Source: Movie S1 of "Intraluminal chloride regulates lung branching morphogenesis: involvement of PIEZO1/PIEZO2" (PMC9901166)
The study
The authors remove lungs from Sprague-Dawley rat embryos at embryonic day 13.5, culture them as explants on membranes for 4 days, and change the composition of the fluid inside the lung lumen by injection at day 0 and day 2, to test what this fluid does in branching growth.

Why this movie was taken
It documents the injection method at day 0, the start of culture. A whole lung explant is seen under a stereomicroscope while a pulled borosilicate glass capillary is used to inject standard solution (salts, glucose and HEPES; the vehicle solution, not an experimental chloride concentration). According to the methods, injected solutions are marked with trypan blue, so blue shows the solution; there is no fluorescent marker. Single panel, no clock. Frame interval, playback speed and scale are not stated; many frames in the file are repeats.

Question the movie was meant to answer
When solution is injected through the capillary at day 0, where in the explant does the blue solution go, and does the explant change during injection?

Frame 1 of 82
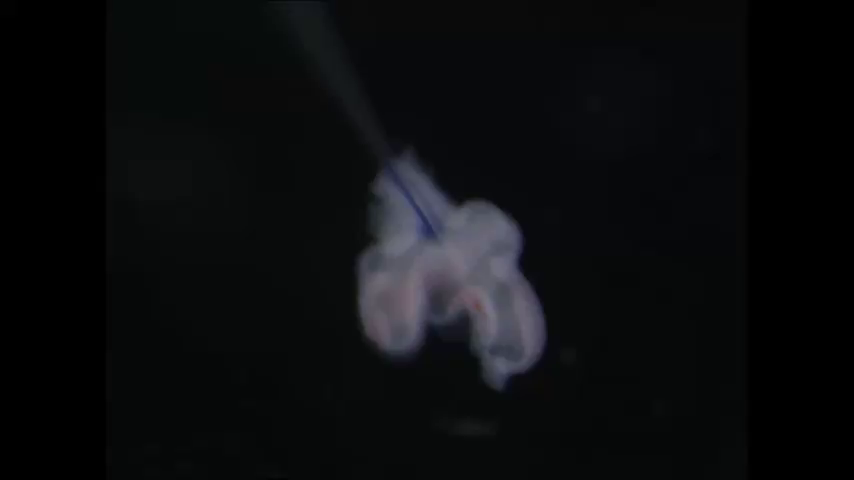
This is a whole rat lung rudiment at embryonic day 13.5: a trachea leading to two primary bronchi, whose epithelial tubes branch inside soft mesenchyme wrapped in a thin mesothelium. At this pseudoglandular stage the lumen is closed at its tips and filled with liquid. In fetal lung generally, the epithelium secretes chloride, and sodium and water follow, so the liquid distends the tubes. That pressure, together with signals between epithelium and mesenchyme such as FGF10, influences growth and branching. The study asks whether the liquid's composition also matters; here only vehicle solution is delivered, as a demonstration of the method.

The capillary is already in place, running down the tracheal stalk toward the bifurcation. Trypan blue forms a narrow line along it, with a slightly broader patch at its end, so most of the dye is probably still in the glass and perhaps a little has entered the lumen. The lobes are pale and show no obvious dye, so the distal airways appear unfilled. The side with an extra rounded lobe is probably the right lung, since rats have a single left lobe. Reddish patches probably mark residual blood in the mesenchymal vessels, as the explant no longer has a circulation.

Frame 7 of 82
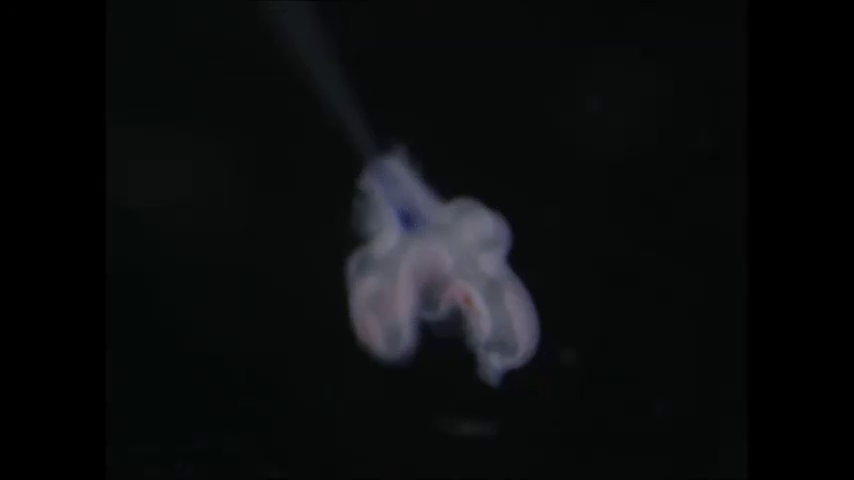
The lung has probably not taken up solution yet; what has changed is how the capillary sits in it. The sharp line of dye has given way to a broader, softer band down the tracheal stalk, darkest just above the bifurcation, but the stained area is no larger than before. Solution newly delivered into the lumen would be expected to add stain and to follow the airway down to its fork, so the softer band is more likely the glass lying out of focus. A little solution around the tip cannot be excluded.

The dye now ends a little higher above the bifurcation, so the capillary has probably been partly withdrawn or repositioned. The trachea has been dragged sideways with it by about a third of its own width, while the lobe tips moved much less, which fits soft mesenchyme bending passively under a local pull. The bronchi and lobes remain pale and have not visibly swollen. The airways are already full of liquid and closed at their tips, so solution can go deeper only by mixing, stretching the walls or displacing liquid back up the trachea. The reddish vessel patches are unchanged, and there is no sign of dye entering the mesenchyme.

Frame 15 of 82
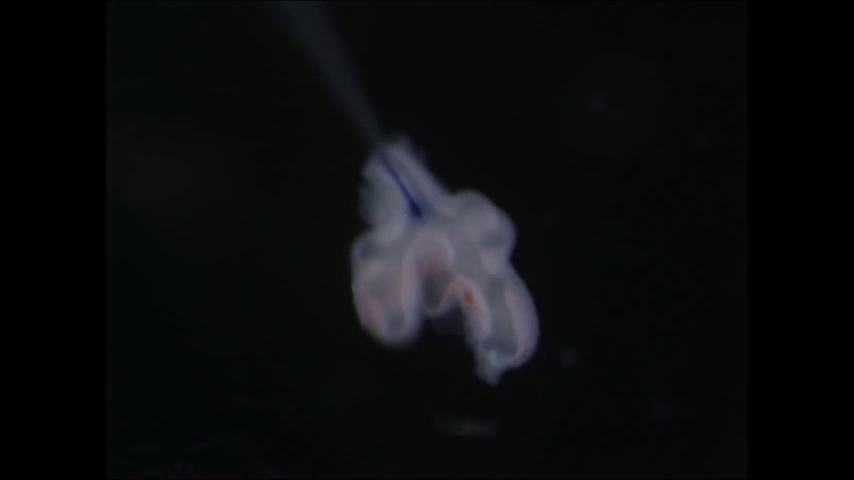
The explant has not taken up visibly more solution; most of the dye still appears to be inside the capillary. The broad band in the trachea has narrowed back to a thin, sharp line ending in a small dark patch just above the bifurcation, and the tissue edges are crisper too, which supports the reading that the band was the glass out of focus. Solution that had really filled the trachea would not be expected to shrink back into a line. The faint haze around the tip may be a little solution in the lumen, but it could also be light scattered by the mesenchyme.

The trachea and the shorter lobe have shifted toward the capillary while the longer lobe's tip stayed put, so the soft explant is probably bending passively as the glass moves. The distance from the bifurcation to the shorter lobe's tip has dropped by roughly a tenth with no delivery at all, so handling alone, by bending or tilting the lobe, can change its apparent length. The bronchi and lobes remain pale and unswollen, giving no sign yet that the distal airways are being distended.

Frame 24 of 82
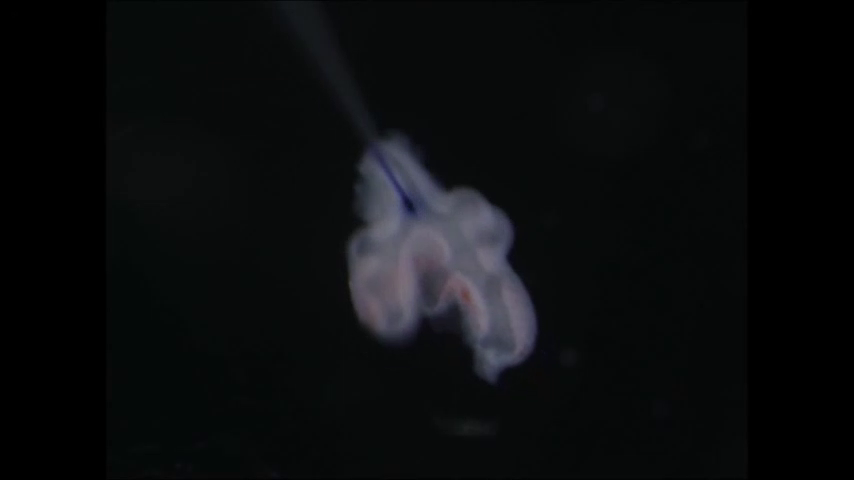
The lung has not visibly taken up more solution. Trypan blue still forms a thin line down the trachea with a dark patch just above the bifurcation, and the faint haze around that patch has not spread into either primary bronchus. The lobes keep their pale color and outlines, with no sign that the airways are being distended.

The trachea and upper lobes have again shifted slightly with the capillary, while the far tip of the longer lobe barely moved. The dye tip has kept its place relative to the bifurcation, so the trachea is probably gripping the glass and the soft mesenchyme is bending passively between it and the lobe tip, which may be held by contact with the surface below. A contraction of airway smooth muscle would be expected to narrow a tube locally, and no such narrowing is visible. The tip thus seems seated in the trachea, with little or no delivery so far.

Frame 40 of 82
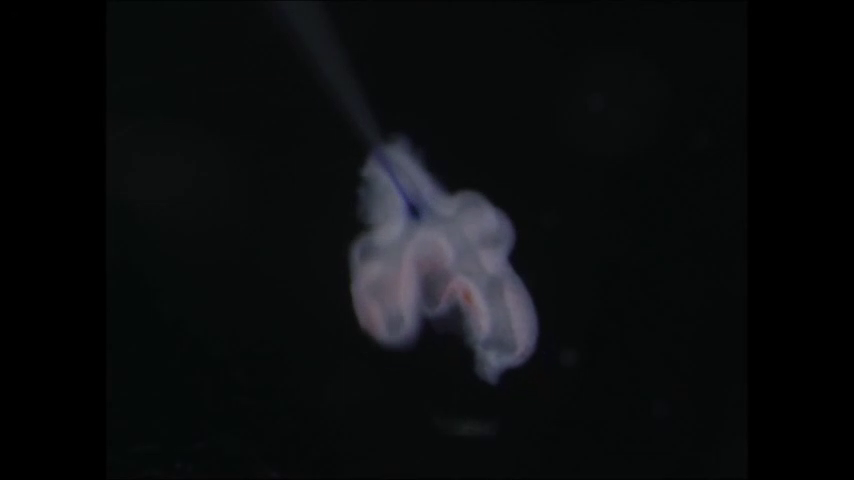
The lung has not visibly taken up more solution. Trypan blue still ends in the same small dark patch just above the bifurcation. The faint haze beside it is no more than marginally wider, too little to count as delivery, and both primary bronchi and all the lobes remain pale.

The trachea and the shorter lobe have eased slightly away from the capillary's entry point, while the tip of the longer lobe stayed put. The dye tip moved with the trachea, which supports passive bending around a seated capillary: the glass was probably nudged inward, and the compliant mesenchyme followed. The lobes kept their contours as they moved, so this looks like displacement rather than inflation. Distension would be expected to widen the airways or round out the lobes, and neither is visible. The lack of filling could mean that injection pressure has not yet been applied, or that the tip is blocked or pressed against epithelium; these frames cannot separate those possibilities.

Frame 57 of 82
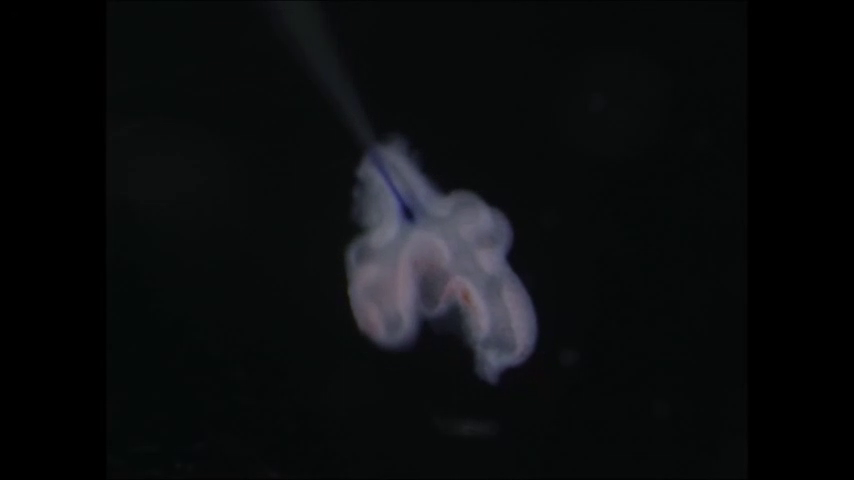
The lung still shows no filling beyond the trachea. The line of trypan blue has become somewhat darker and more continuous along the stalk, but it keeps its narrow, straight shape and still ends in the dark patch just above the bifurcation. Solution entering the lumen would be expected to spread out to the tracheal wall or on into a primary bronchus, so the darker line more likely reflects dye in the glass coming into better focus, although a thin film of solution around the capillary cannot be excluded.

The trachea and shorter lobe have swung slightly sideways with the capillary, while the tip of the longer lobe has again stayed put. This continues the passive bending seen earlier. The lobes keep their outlines and the clefts between them have not narrowed, so there is no sign of a pressure rise large enough to stretch the epithelium and its soft mesenchyme.

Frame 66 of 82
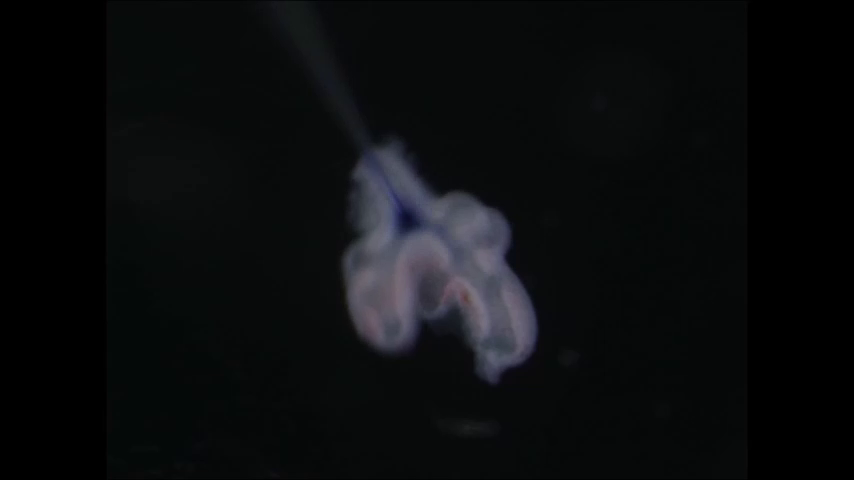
The lung is now taking up solution, the first clear delivery in this movie. Trypan blue has spread from the tip into a dark triangular pool at the bifurcation, its lower corners pointing toward the two primary bronchi, and a faint trail leads into the bronchus on the side with the extra rounded lobe. The spread comes abruptly after a long still period, so the solution was probably pushed out by pressure, since diffusion alone would be expected to leak steadily. It also argues against a permanently blocked tip.

The pool's shape matches a forked lumen, which suggests that the epithelium is containing the solution; a leak into mesenchyme would more likely form a rounded, unbounded cloud. The dye in the upper stalk looks wider and softer, perhaps from reflux around the glass, though focus also softened. The shorter lobe and trachea shifted slightly, but the distal lobes remain pale without clear swelling, so any distension is probably still small and proximal.

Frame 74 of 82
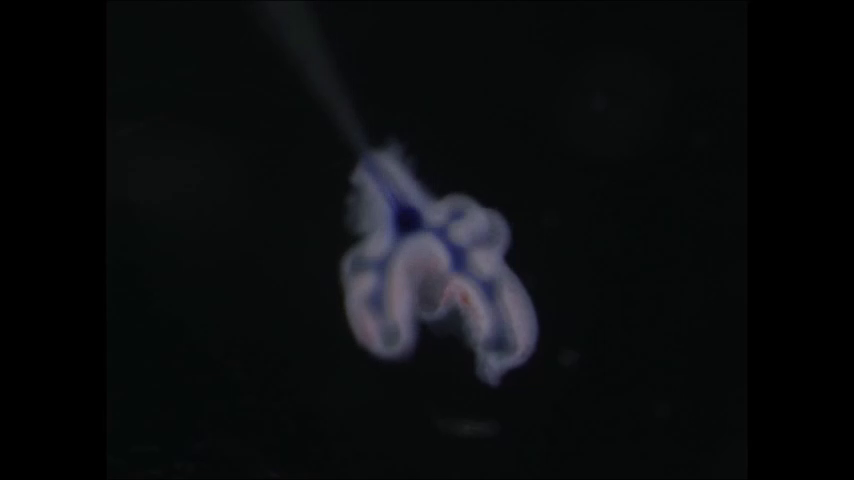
The lung's airway tree is now filling from the bifurcation outward. Trypan blue runs through both primary bronchi and into their first side branches, including one in the extra rounded lobe, although that lobe's outer bud stays undyed. It goes farther and stains darker on that side, reaching nearly to the tip of the longer lobe; the shorter lobe's airway is fainter, and its rounded tip still holds mostly undyed liquid. Pressure-driven flow probably carries the dye along the open lumen, mixing with the resident liquid, and unequal resistance or the capillary's aim could explain the asymmetry.

The dye outlines branching tubes while the surrounding mesenchyme stays pale, so the epithelium appears to contain it without an obvious leak. The bifurcation pool has widened, and the dye band up the trachea is broader, consistent with some reflux around the glass. The lung fills without measurable swelling: the longer lobe keeps its width within about 1%, its visible airway is no wider, and the whole explant's outline has grown by no more than about 2%. The shorter lobe's tip has moved outward, but the bifurcation moved the same way, and the distance between them only returns to its value at frame 7, before any clear delivery, so bending explains it as well as distension. The added volume was probably small, or was balanced by liquid escaping up the trachea.

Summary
The embryonic day 13.5 rat lung is a branching epithelial tube, closed at its tips, filled with liquid and embedded in soft mesenchyme. Liquid added through the trachea must therefore mix with resident liquid, stretch the walls or push liquid back out. No clock is shown, so times are frame numbers; most frames are repeats of about twelve distinct images, so filling speed cannot be read.

From frame 1 to 57, the lung took up little or no solution. Trypan blue stayed in a narrow line ending just above the bifurcation; the broader band at frame 7 was probably defocus. The trachea and nearby lobes shifted with the capillary, fitting passive bending of compliant tissue. At frame 66, a dye pool had formed at the bifurcation and begun to enter one bronchus. At frame 74, dye outlined both primary bronchi and early side branches, farther and darker on the side with the extra rounded lobe. This spread, after many images with none, fits pressure-driven flow through a continuous lumen. The mesenchyme stayed pale, so the epithelium apparently contained the solution.

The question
The solution goes from the tracheal capillary to the bifurcation, then through both primary bronchi into early branches. The movie answers this clearly: frames 1 to 57 show the unfilled lung, frame 66 the first clear delivery and frame 74 the outlined airways. Filling is uneven, the shorter lobe's tip stays largely undyed, and no obvious leak appears.

The explant changes in dye content and position, not measurably in size. Its outline grows by no more than about 2% from the last unfilled image to the filled one, which focus and tilt could produce, and the longer lobe's width is unchanged within about 1%. The shorter lobe's tip lies farther out at frame 74, but its distance from the bifurcation had been the same at frame 7, before clear delivery. The flat view cannot show swelling in depth, complete liquid replacement or later effects on branching.

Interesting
1. The two sides fill unequally, and the side that ends darker also received dye first, at frame 66. Airway resistance, wall compliance or capillary aim could cause this, and could make luminal composition differ between lobes. The asymmetry is clear, its cause uncertain; in the companion day 2 movie, too, one side fills before the other. Repeat injections with the tip re-aimed, and measure lumen widths and dye intensity per lobe.

2. The shorter lobe's tip remains largely undyed while its proximal airway stains. Resident liquid may be trapped in the closed bud, so the distal epithelium may initially meet a diluted solution. I am moderately sure; tissue depth could hide faint dye. Airway peristalsis could mix the liquid later, since modeling suggests it strongly affects solute transport in the embryonic lung [PMC4493131]. Track a fluorescent tracer by confocal imaging and sample tip chloride with a sensor.

3. Dye reaches nearly to the longer lobe's tip without measurable widening of that lobe or its airway. Solution may mostly replace resident liquid, with the excess escaping around the glass, where the tracheal dye band broadens. If so, the method may change composition more than pressure. Confidence is moderate; a small volume or swelling in depth would look the same. Inject known volumes while recording lumen pressure and three-dimensional shape, collect the reflux, and compare capillary movement without injection.

